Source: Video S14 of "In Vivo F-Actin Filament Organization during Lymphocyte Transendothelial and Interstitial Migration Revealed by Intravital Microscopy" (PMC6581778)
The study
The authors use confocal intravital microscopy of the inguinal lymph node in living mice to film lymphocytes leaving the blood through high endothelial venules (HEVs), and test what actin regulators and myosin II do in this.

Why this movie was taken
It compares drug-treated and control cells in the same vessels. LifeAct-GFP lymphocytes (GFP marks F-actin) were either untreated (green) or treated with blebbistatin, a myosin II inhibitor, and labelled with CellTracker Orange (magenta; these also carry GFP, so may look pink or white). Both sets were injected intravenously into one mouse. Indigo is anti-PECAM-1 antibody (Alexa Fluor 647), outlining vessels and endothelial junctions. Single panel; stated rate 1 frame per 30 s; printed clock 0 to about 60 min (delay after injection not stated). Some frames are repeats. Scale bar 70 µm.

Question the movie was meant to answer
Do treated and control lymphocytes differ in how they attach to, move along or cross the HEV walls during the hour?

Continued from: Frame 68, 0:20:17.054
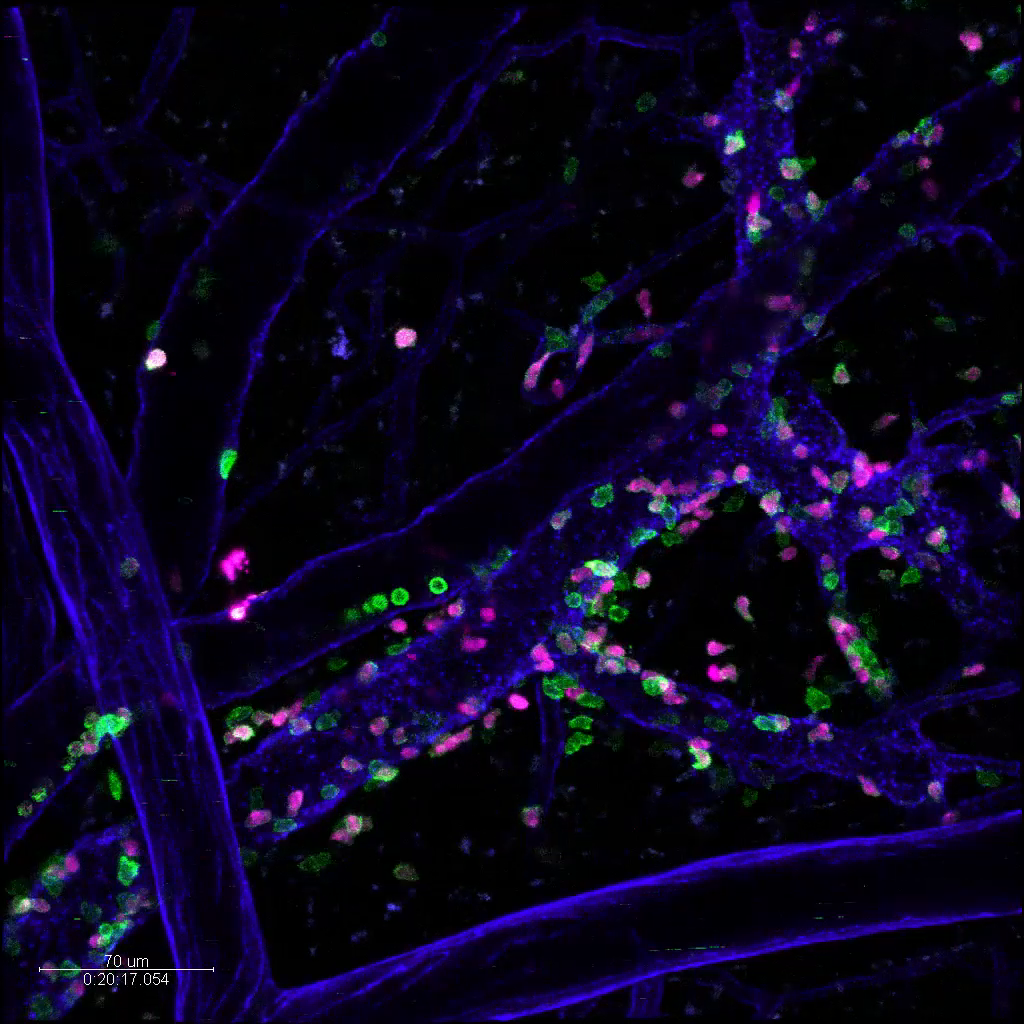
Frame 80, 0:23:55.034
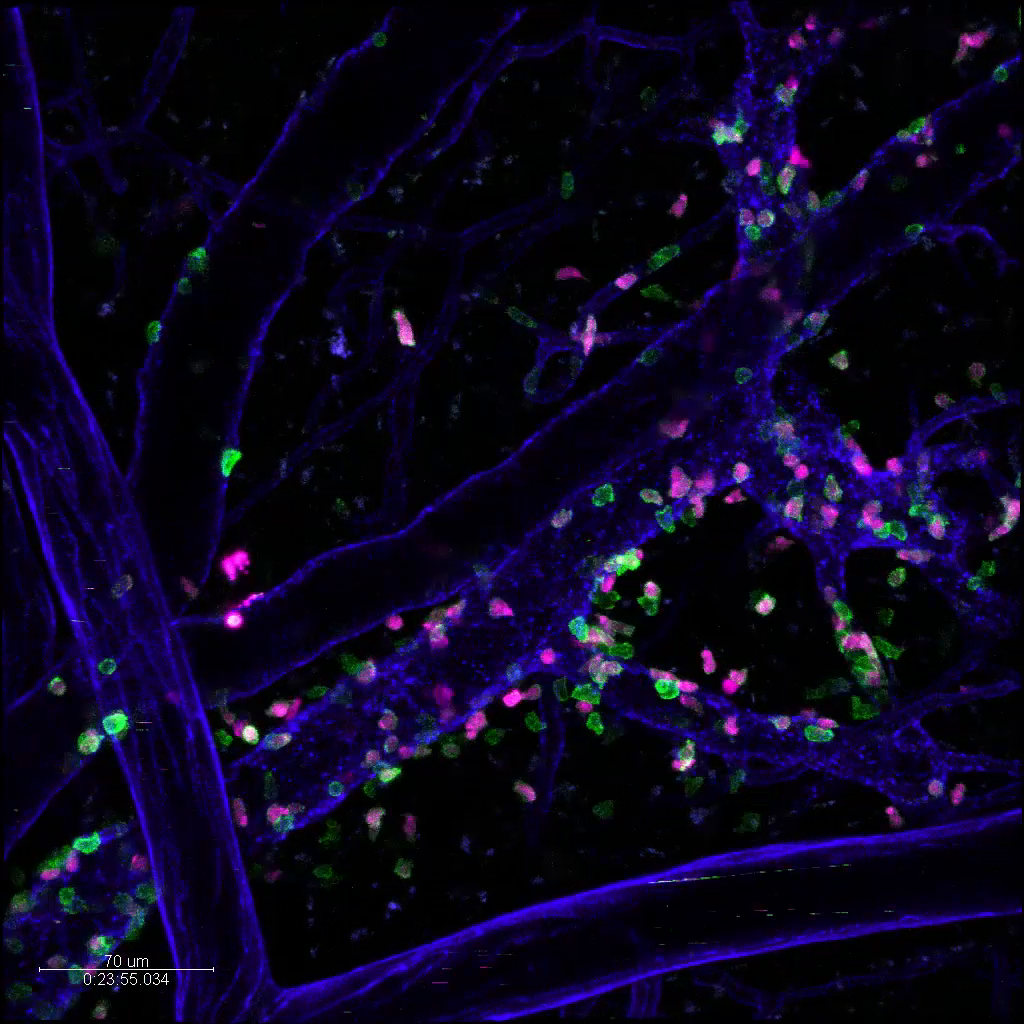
The vessels carry lymphocytes through different kinds of movement, and treated cells retain at least two. A very bright double-labelled cell, so probably treated, passes along the wall of a smooth-walled vessel, advancing about 75 µm in under two minutes. It slows toward the end, then is gone. This speed, well above crawling, favours rolling along the wall that never became arrest, and supports reading earlier rows as one cell.

In the capillary loop, a treated cell stretches around the bend and advances roughly 40 µm up the other limb. It can deform enough for this, though blood pressure may help push it.

On the lower HEV branch, a bright control cell crawls about 19 µm in two minutes, then stops, as if finding a crossing site or firmer adhesion. By contrast, treated cells on the loop-facing trunk wall bunch together without clearly dispersing into tissue, and those already in the loop shift only 5-10 µm. Delayed exit is possible, but local crowding could also hold them.

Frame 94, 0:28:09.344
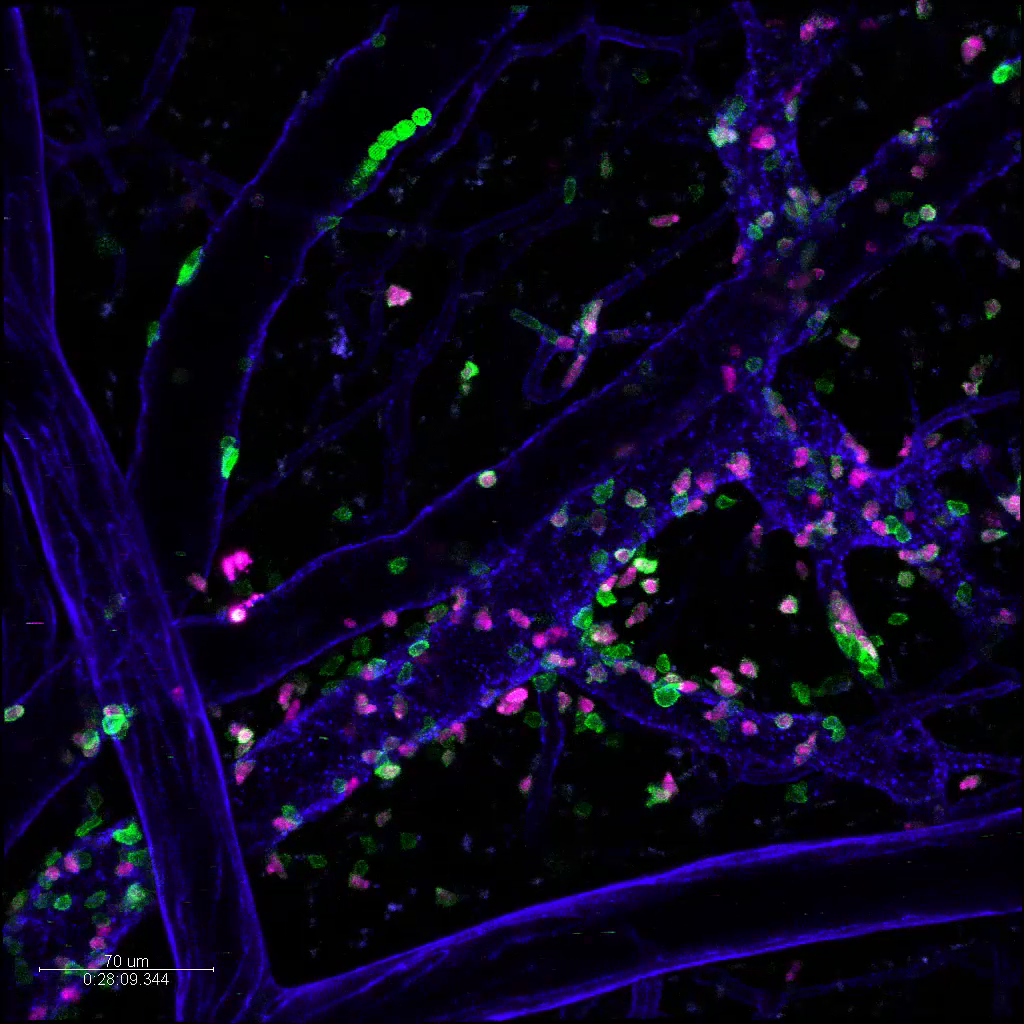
The vessel walls are converting some contacts into firm adhesion while letting others go. In one smooth-walled vessel, a control cell flattens along the wall and brightens in LifeAct-GFP, consistent with integrin-dependent spreading and cortical F-actin, while its long-attached neighbour holds on. A row of bright discs about 36 µm long on the opposite side, present only at the end, is probably one rolling control cell scanned repeatedly. In the vessel beside the trunk, a double-labelled, probably treated, cell seems to travel over 100 µm within a minute, if it is the same cell: rolling or flow, not crawling.

In the capillaries, one treated cell advances about 18 µm toward the loop and another stretches into it, so treated cells still deform under confinement. A treated cell far from the HEVs moves about 13 µm and becomes compact and lobed, evidence that its rear can retract.

Treated cells on the loop-facing trunk wall reshuffle without clearly leaving. A control cell appears just outside that wall and lingers, a possible exit. Delayed treated crossing remains possible but unproven.

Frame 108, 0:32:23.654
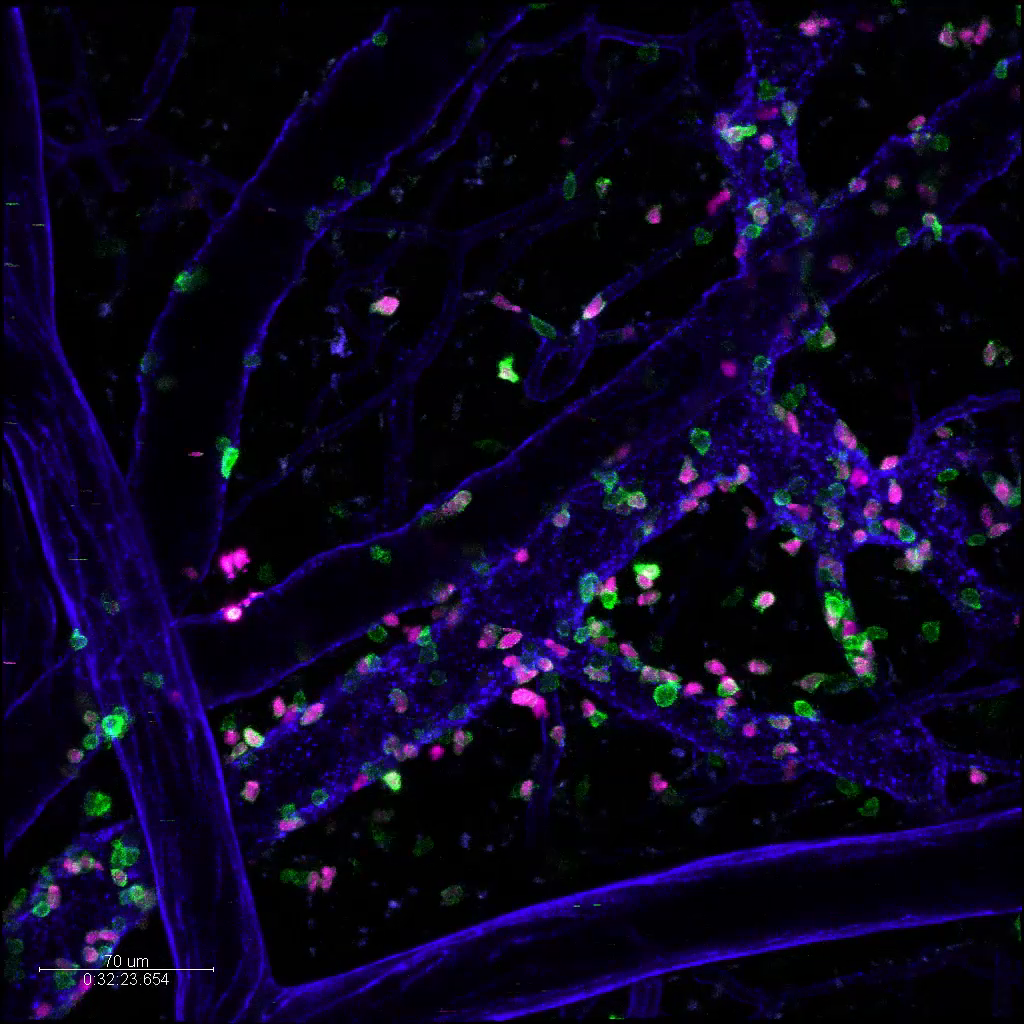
One smooth-walled vessel gives the clearest like-for-like comparison yet: a control cell and a double-labelled, probably treated, cell follow nearly the same path through it. Each travels about 155-160 µm in 36 seconds, roughly 4 µm/s, then disappears. That is far faster than crawling and suggests rolling or slow carriage near the wall, which would depend on adhesion bonds and blood flow more than on myosin II. One cell of each kind is only a hint.

Beside the trunk, a rounded double-labelled cell holds to a smooth wall for over three minutes, then stretches and slides about 11 µm in 36 seconds, either polarizing to crawl or yielding to flow. The control cell that had flattened and brightened in LifeAct-GFP dims but stays attached, so its F-actin gain was probably transient, unless it shifted in depth.

Treated and control cells both pass round the capillary bend. At the upper venule, the CellTracker-bright treated cell reaches the PECAM-1 edge again and slips outside, probably the same cell leaving the outline for the second time. At the trunk junction, treated cells remain crowded, and a large one just outside the wall changes shape with little travel; delayed dispersal remains possible, but exit rates are still unresolved.

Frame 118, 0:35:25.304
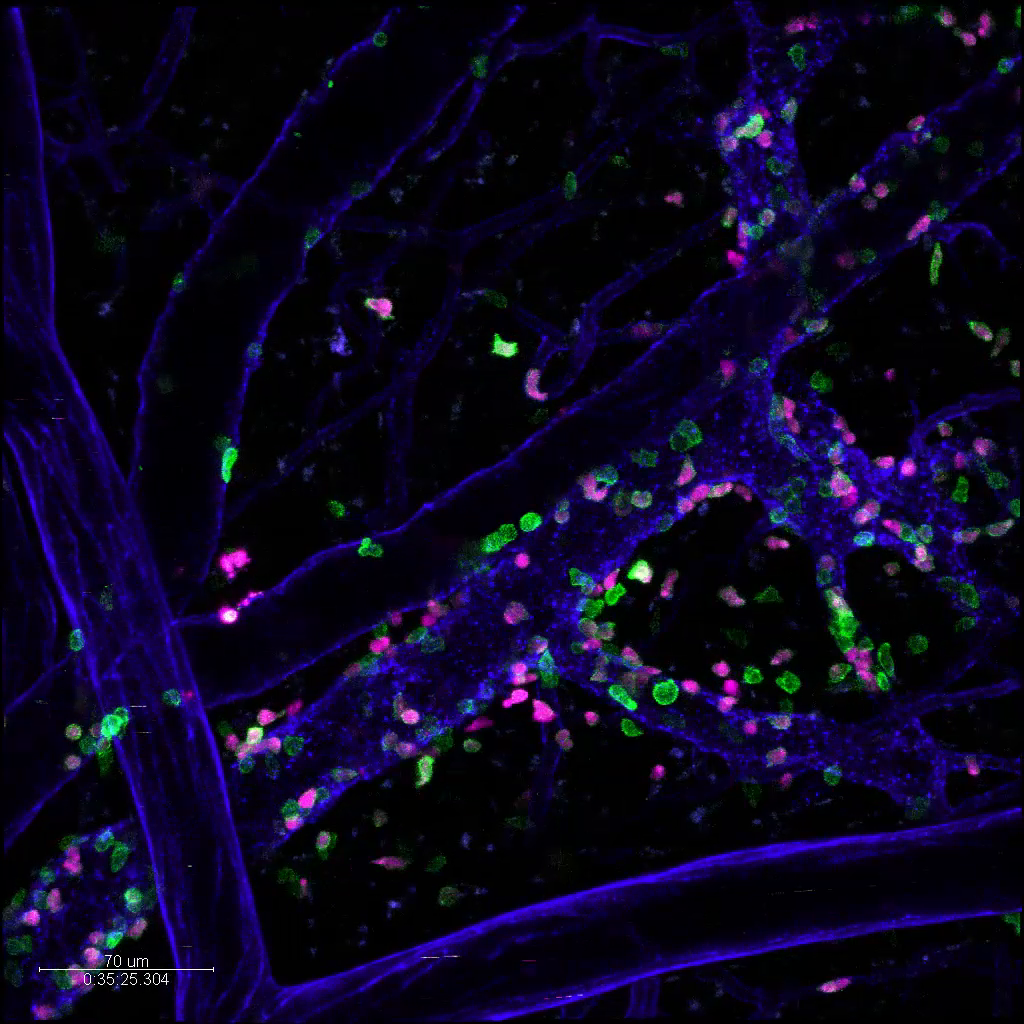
The narrow capillary again shows that a treated lymphocyte can deform and keep moving. One passes down a limb of the small loop and curls into a hook around the bend, covering about 43 µm in three minutes (14 µm/min), although blood pressure may help push it.

At the trunk, treated cells behave differently: a row stays stretched along the loop-facing wall without clearly leaving, while a control cell in the loop tissue moves about 13 µm. This keeps delayed exit possible, though crowding could hold them too. The large treated "cell" outside the junction now separates into two bodies, so it was probably two cells. A control cell outside the upper branch thins to about 18 µm long, so elongation is not unique to treatment.

Beside the trunk, the stretched double-labelled cell rounds and slides about 16 µm within 36 seconds, favouring loosening under flow over crawling. Short rows of double-labelled, then control, discs along this vessel probably record rolling by both populations.

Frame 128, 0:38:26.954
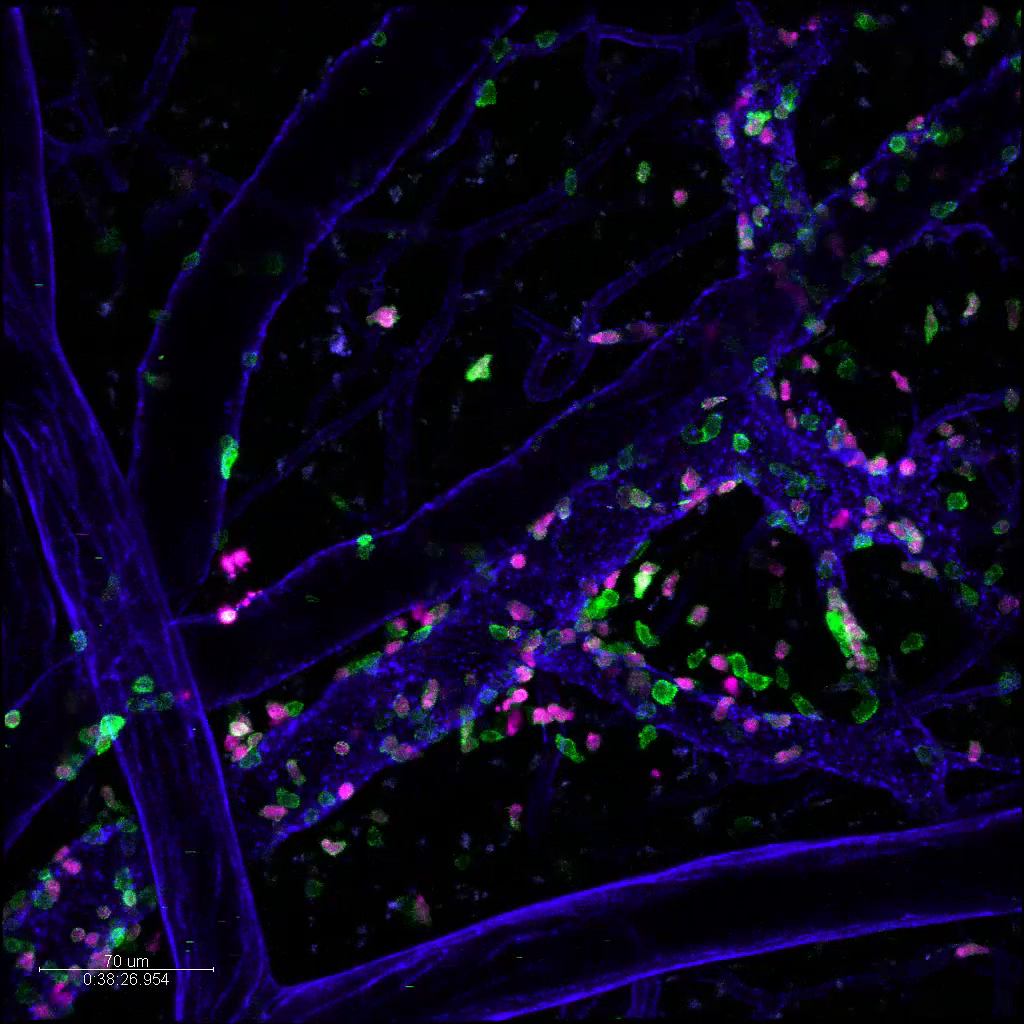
Interstitial and capillary movement continues in both populations, while delayed exit remains the main possible effect of treatment. The treated cell hooked in the small capillary loop straightens, leaves the bend and moves about 34 µm along the adjoining limb (11 µm/min), so it can reshape repeatedly under confinement, though blood pressure may help. In the enclosed tissue, another treated cell migrates about 15 µm (5 µm/min), showing that treated cells there are not uniformly stalled.

A GFP-bright control cell near the capillary loop first lingers, then extends a protrusion and finally compacts farther along, consistent with actin-driven protrusion followed by rear retraction. At the lower-branch junction, a control cell separates from the wall-side cluster and advances roughly 14 µm into tissue in the last 36 seconds, probably dispersing after exit. Treated cells on the loop-facing trunk wall thin out but do not visibly cross. Brief rows of bright control discs along the trunk again suggest rolling without arrest.

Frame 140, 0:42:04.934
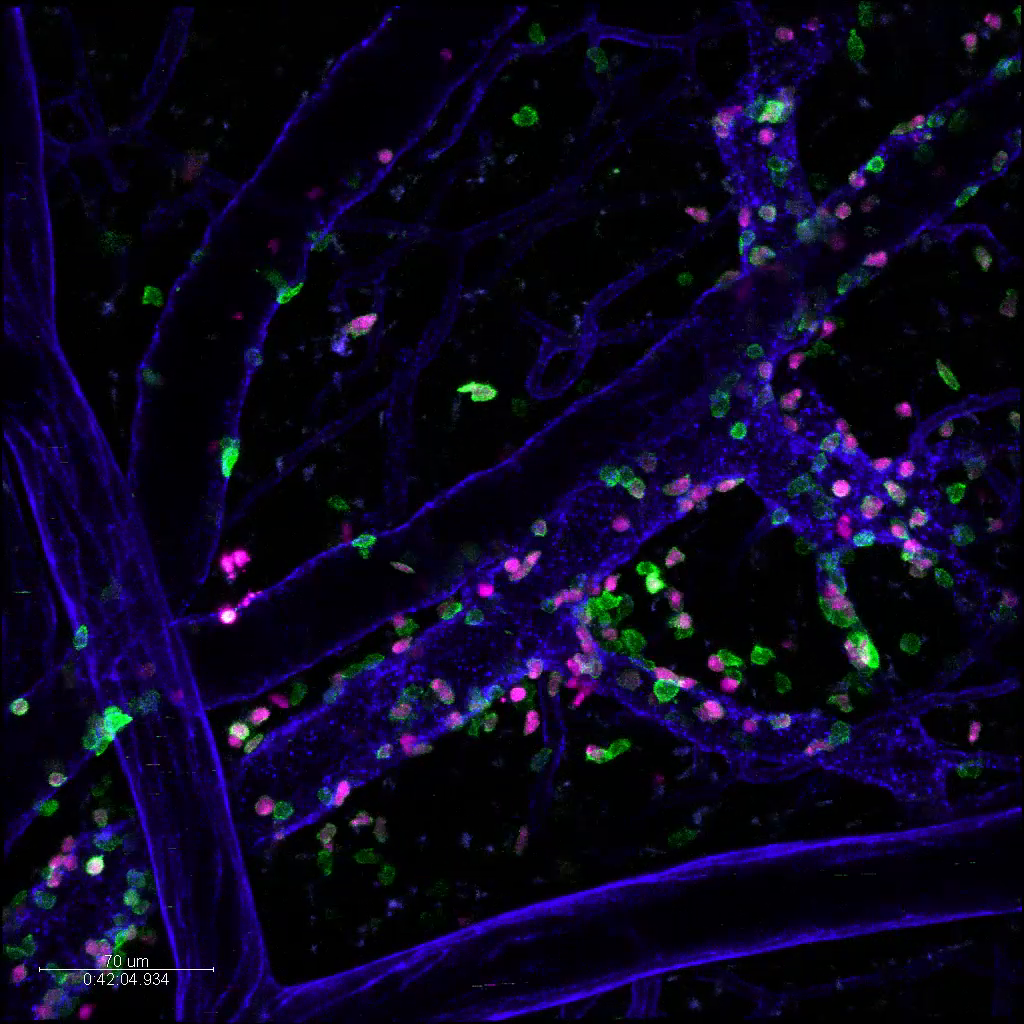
The vessels again separate fleeting contact from firm adhesion. Beside the trunk, control cells leave two rows of ring-like discs, each about 70 µm long, then vanish; the first fades into blur at one end, consistent with a cell rolling or drifting across the imaged depth. At the end, spaced treated discs extend over 100 µm through another smooth-walled vessel, so probably at least one treated cell travels similarly. A control cell newly flattens on that vessel's wall and stays for at least 36 seconds, as expected for integrin arrest.

The straightened treated cell continues along its capillary limb at about 10 µm/min, then is lost, perhaps into another vessel or depth. A thin control cell outside the upper branch migrates about 21 µm while staying elongated, so thinness alone is not a retraction defect.

On the loop-facing trunk wall, three treated cells in the row keep the same spots to within about 3 µm, as they have since about 32 minutes. The row is therefore held by the same cells, not by new arrivals replacing leavers. Stalled crossing or over-firm adhesion is plausible, as in myosin IIA-deficient naive T cells, which accumulate on HEVs (PMC3777879), but crowding or poor health could also hold them.

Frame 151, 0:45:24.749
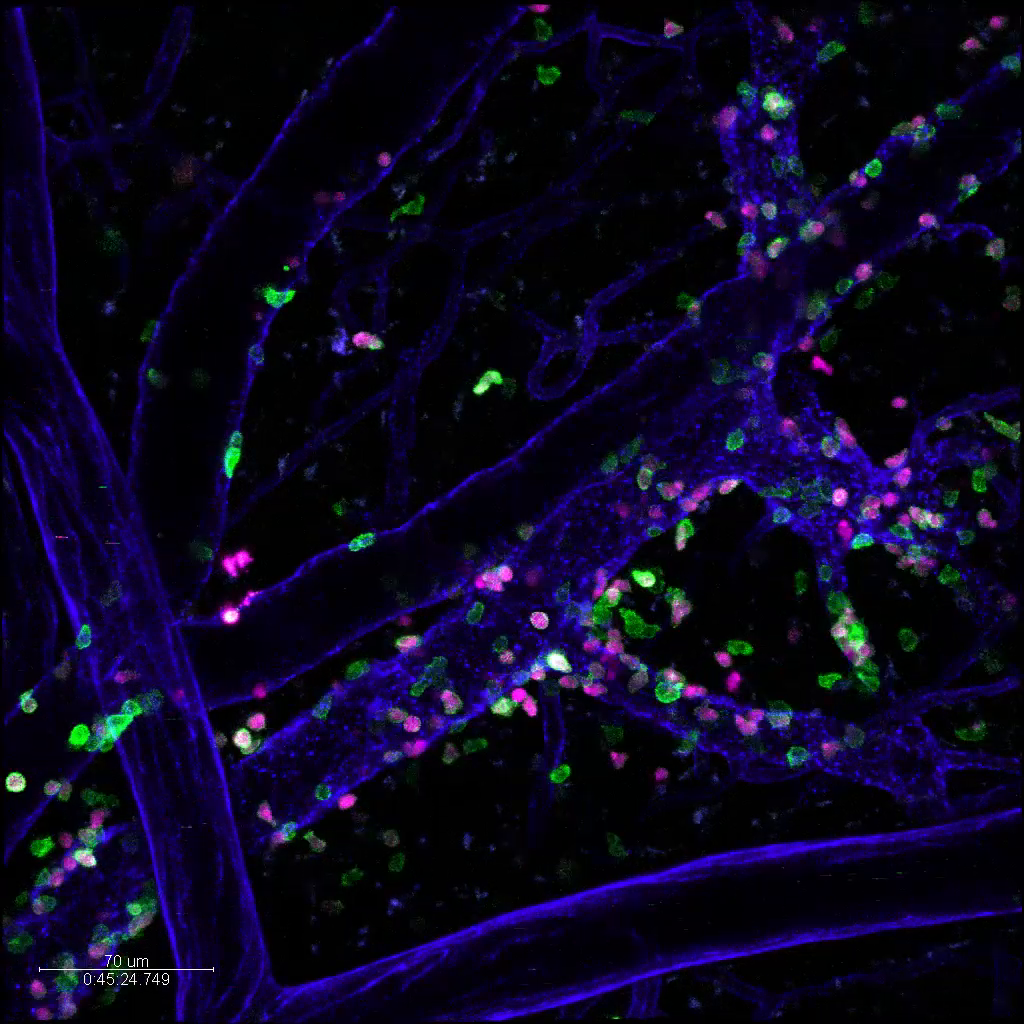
The right-hand venule may be releasing lymphocytes into the tissue it borders, again most visibly control cells. One control cell separates from the mixed stream along this venule and stays at its loop-facing edge for over a minute, a possible exit. A dimmer one lingers higher along the same edge. On the trunk, treated cells still hold their row without visible crossing, and treated cells deeper in the loop hardly shift, so delayed exit stays plausible but unproven.

Treated cells are not uniformly stalled: one outside the upper branch shifts about 15 µm and becomes bilobed, while a thin control cell nearby travels about 30 µm, still elongated.

In the upper smooth-walled vessel, both populations can hold. The newly flattened control cell has stayed for over three minutes, and a treated cell farther along the same wall has kept its place within about 2 µm for just as long, supporting integrin arrest in each. Elsewhere in this vessel, a short row of bright double-labelled discs vanishes within 36 seconds, as expected for rolling. Two bright double-labelled cells have just appeared on the trunk, too recently to call arrested.

